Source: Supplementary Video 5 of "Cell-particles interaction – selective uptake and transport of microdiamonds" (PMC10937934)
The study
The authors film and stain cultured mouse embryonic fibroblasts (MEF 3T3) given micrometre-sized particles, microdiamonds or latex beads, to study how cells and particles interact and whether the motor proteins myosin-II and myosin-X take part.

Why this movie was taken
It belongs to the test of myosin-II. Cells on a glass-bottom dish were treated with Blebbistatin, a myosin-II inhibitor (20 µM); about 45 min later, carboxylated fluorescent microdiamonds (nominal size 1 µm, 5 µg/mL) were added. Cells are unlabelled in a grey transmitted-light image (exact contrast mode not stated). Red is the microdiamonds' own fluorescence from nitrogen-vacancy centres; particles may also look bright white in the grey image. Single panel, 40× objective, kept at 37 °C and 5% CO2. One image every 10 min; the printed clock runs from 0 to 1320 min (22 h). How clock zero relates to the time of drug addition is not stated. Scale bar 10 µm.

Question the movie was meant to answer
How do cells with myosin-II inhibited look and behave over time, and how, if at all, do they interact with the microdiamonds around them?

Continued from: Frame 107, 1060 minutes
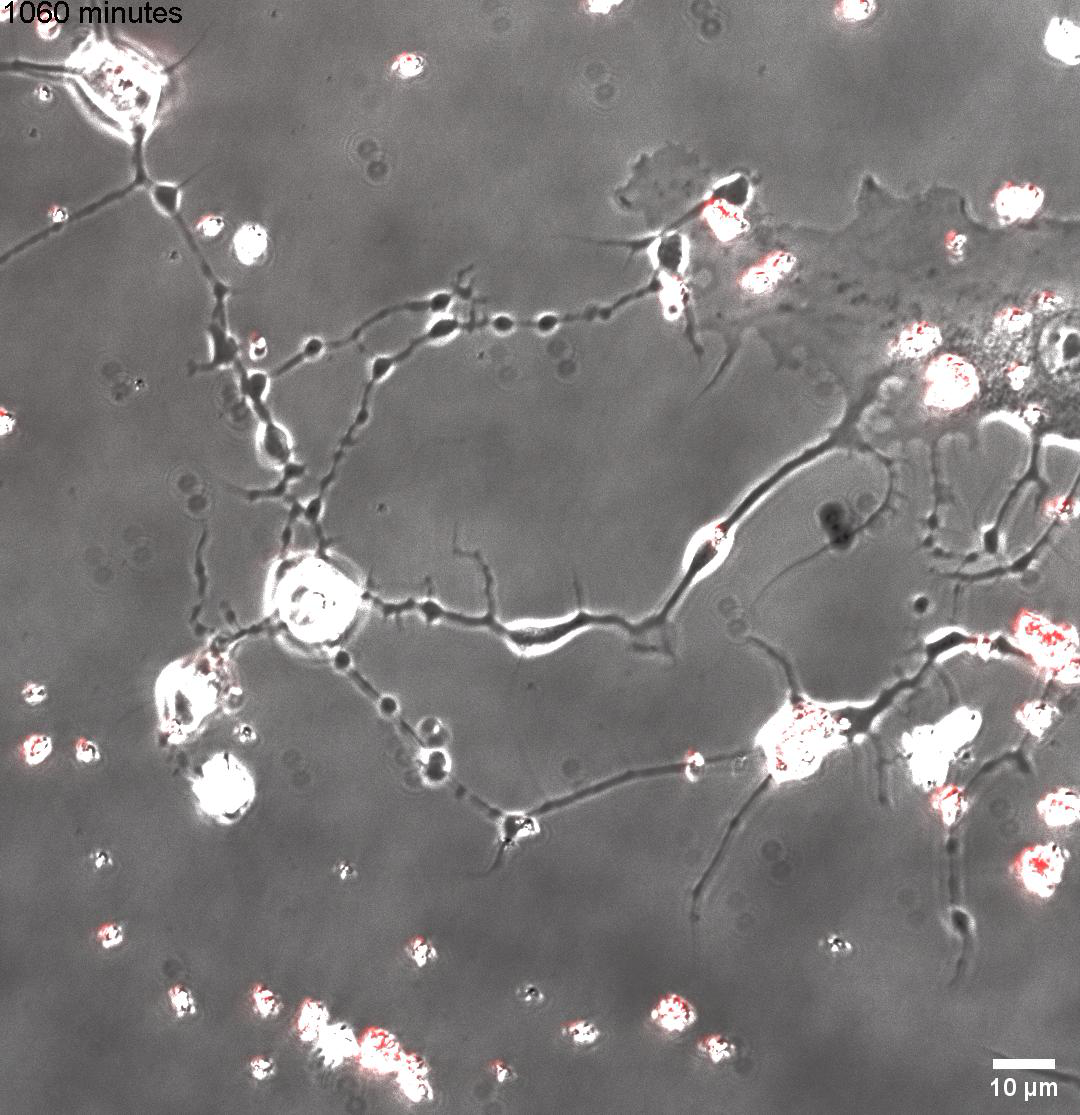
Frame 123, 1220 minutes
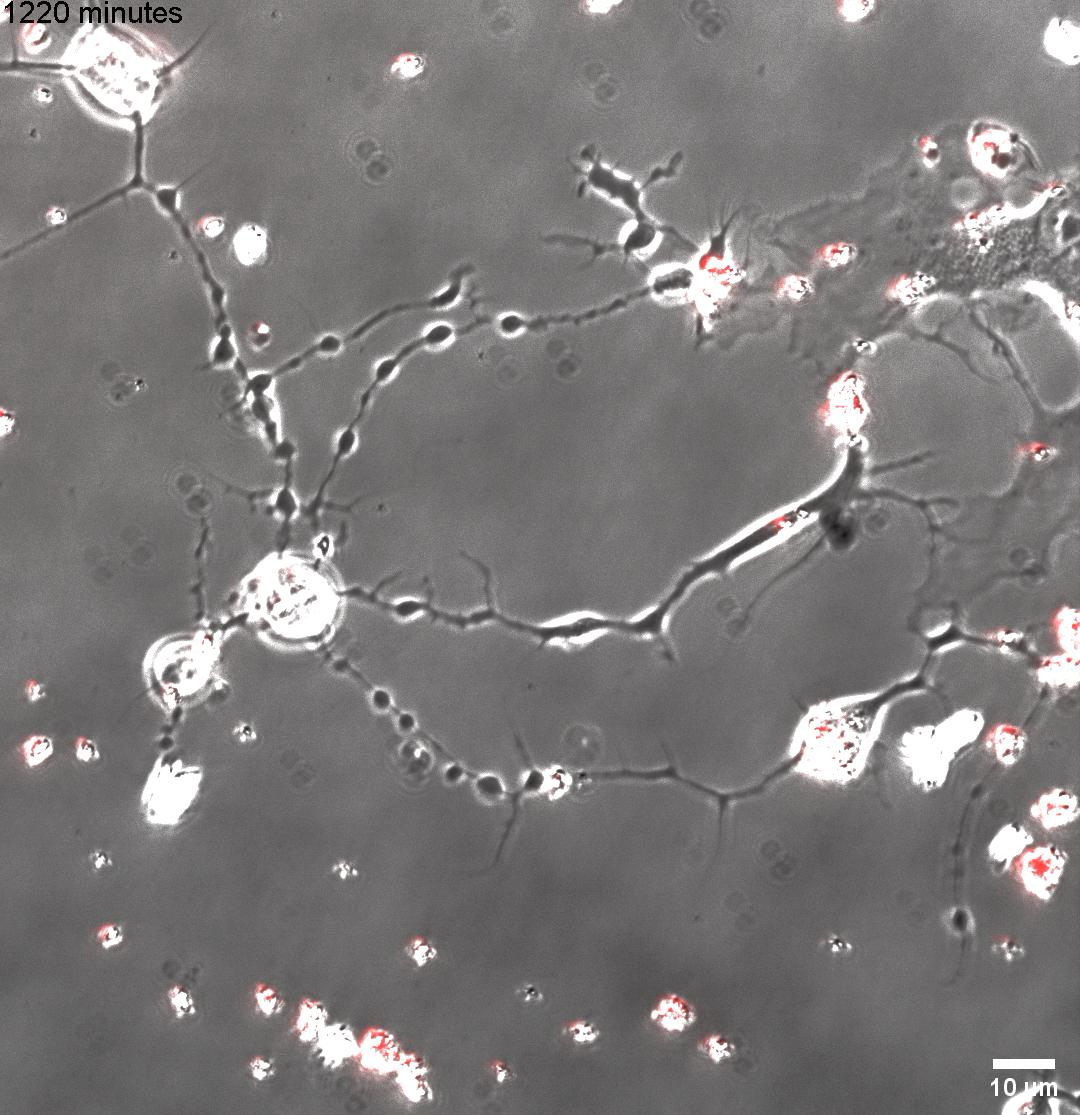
The central fibroblast keeps migrating in the turned direction but is abandoning part of its rear with cargo, so carriage by the body is not secure. The nucleus and granular cytoplasm moved roughly 19 µm farther, behind an advancing upper margin, supporting the earlier inference of a turn. Meanwhile lamella webbed the stranded rear fibres around the tether by about 1140 minutes, probably through actin assembly on remaining adhesions. This sheet then tore open or collapsed into concave-sided, branched processes.

As it did, the largest clump beside the nucleus jerked about 9 µm toward the tether within 30 minutes. It now sits at the tether's end, joined to the body by little more than a thread. The tether's swelling thickened and moved its microdiamond about 11 µm toward that end, consistent with cytoplasm redistributing under tension, residual or passive.

The outer fan spread, then collapsed after 1190 minutes, packing nearby clumps together. The overlapped end's cytoplasm rounded further, probably as adhesion continues to fail.

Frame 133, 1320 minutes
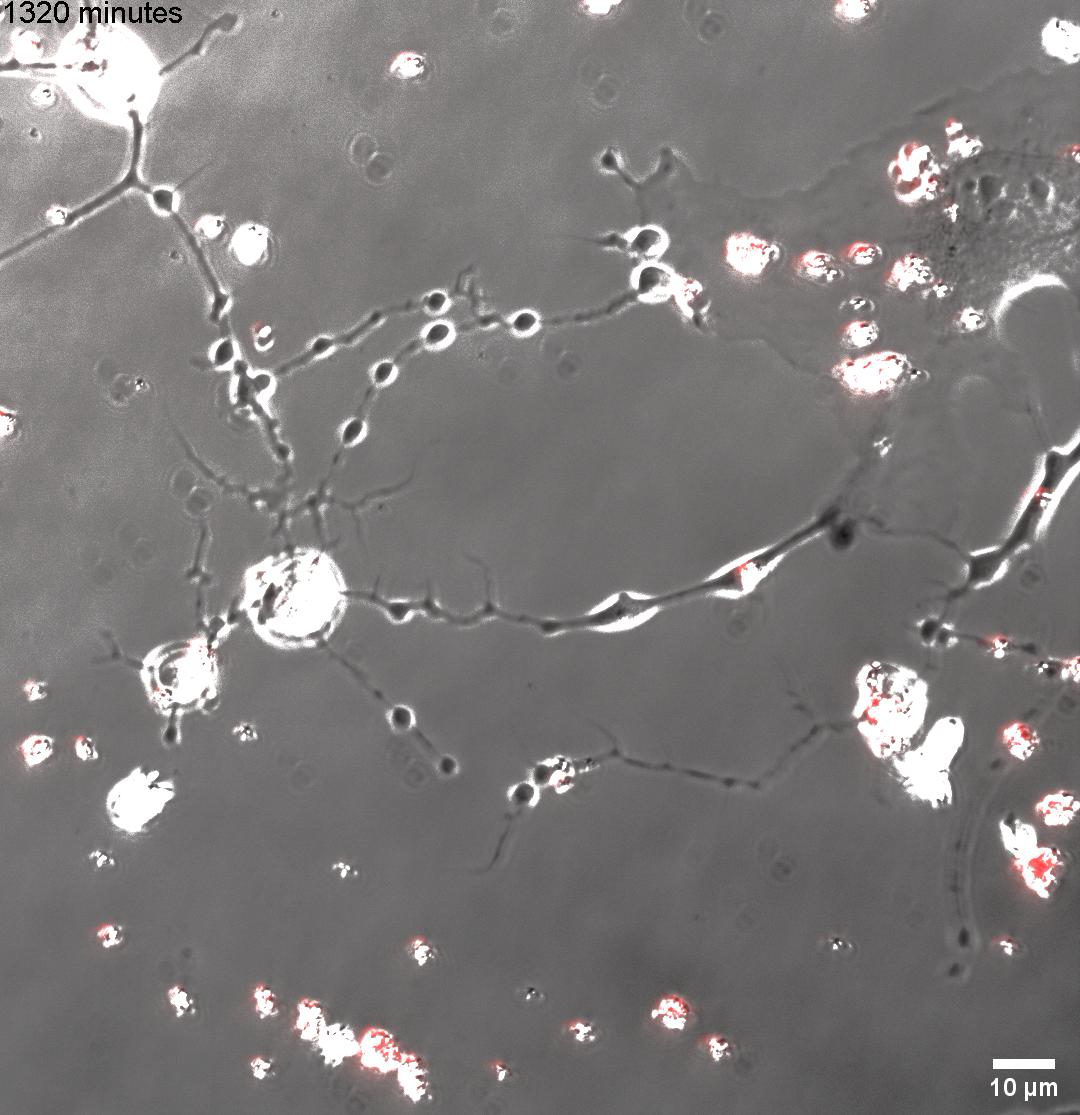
The central fibroblast is recovering cargo it seemed to be abandoning, because it is spreading broad lamella again under blebbistatin. Its torn rear sheet regrew around the largest clump by about 1290 minutes, so the loss I described was reversible. That clump moved about 7 µm bodyward while the tether parted from it and shrank away by some 11 µm, its microdiamond sliding back with the swelling.

Margins and particles again moved oppositely: lamella spread smoothly outward as the outermost clump came about 6 µm inward, leaving a fragment on the beaded process. This supports actin flow through well-spread lamella carrying particles, besides local deformation, though internalisation remains unproven. Another large clump shifted about 13 µm toward the tether side with the apparent nucleus, suggesting the body turned back.

Elsewhere, links failed. The lower sheet collapsed into a thick cord, a beaded strand broke by 1240 minutes, and the particle-packed lower-arm body rounded and apparently separated by about 1300. Residual or passive tension could sever such thin links, so cell integrity suffers while protrusion and particle gathering persist.

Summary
A fibroblast normally balances actin-driven protrusion and integrin adhesion against myosin-II contraction. Here, under blebbistatin, protrusion continued while coordination between the cell's edges seemed poor. The central fibroblast began broad, with bundle-like streaks in its lamella. These were fainter by 90 min, though a corner briefly became taut again at 60 min and fine streaks were still visible at 160 min. By 300 min it combined sheets with a narrow, branched arm. Lamella repeatedly collapsed and regrew: a notch closed around a hole by about 340 min, the hole widened by 430 min, and lamella largely replaced it by 530 min. After about 770 min the cell body crawled over its arm behind new lamella, stretching long tethers at its rear, and turned between 940 and 1060 min.

Microdiamonds moved inward through spread lamella, probably with actin flow. Others rode outward with an edge, travelled with the body, merged as processes collapsed, or were left behind. By 1320 min the cell had regrown broad lamella and kept some cargo, while stranded cytoplasm had rounded and the thin processes had beaded.

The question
The movie answers partly. Treated fibroblasts lose their broad, taut shape, become branched and tethered, yet still protrude and migrate (0, 300, 530 and 810 min). They also gather microdiamonds: particles moved inward while those on bare glass stayed put (30-90 min), massed toward the front (250-300 min) and packed beside the nucleus (810 min). Some were later left behind (1320 min).

Attachment and transport are therefore clear, but internalisation is not, since this view cannot place particles inside or beneath the membrane. The movie has no untreated control, follows essentially one cell and does not measure inhibition. In the paper's other movies, untreated cells stayed compact or broad over 2-3 h, and another treated cell lost its branches over hours of a movie described as including drug washout at 6 h. This supports a drug effect on shape, but does not show that myosin-II is dispensable for particle transport.

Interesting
First, thin processes developed round swellings from about 830-860 min, while the neighbour's body and stranded cytoplasm rounded. This could be pearling, as membrane tension overcomes weakened cytoskeletal support, or early degeneration, since blebbistatin can be toxic in long experiments and under blue light (PMC4886532). Another treated cell also formed beaded tails, and a swelling moved toward its still active body, which argues against simple death. The beading is certain, its cause is not. Actin and microtubule labels and a viability dye, followed through washout, would help.

Second, smooth, bright-rimmed arcs and widening holes (430, 530 and 810 min) suggest tension despite blebbistatin. Untreated cells have similar concave edges, so arcs alone are not a drug effect. The source here could be residual myosin-II or passive cortex and membrane. I am fairly confident of tension, not its source. Laser-cutting rims, with phospho-myosin staining, a dose series and myosin-II knockdown, could separate these.

Third, the cell gathered and dropped large jagged objects lacking clear microdiamond fluorescence. Surface attachment may suffice for transport. Similar objects appear in another treated movie, and blebbistatin precipitates slowly above about 10 µM, lowering the dissolved dose (PMC4886532). The movement is clear, their identity a guess. Cell-free drug controls, spectroscopy and a membrane-impermeant quencher or surface label could test this.

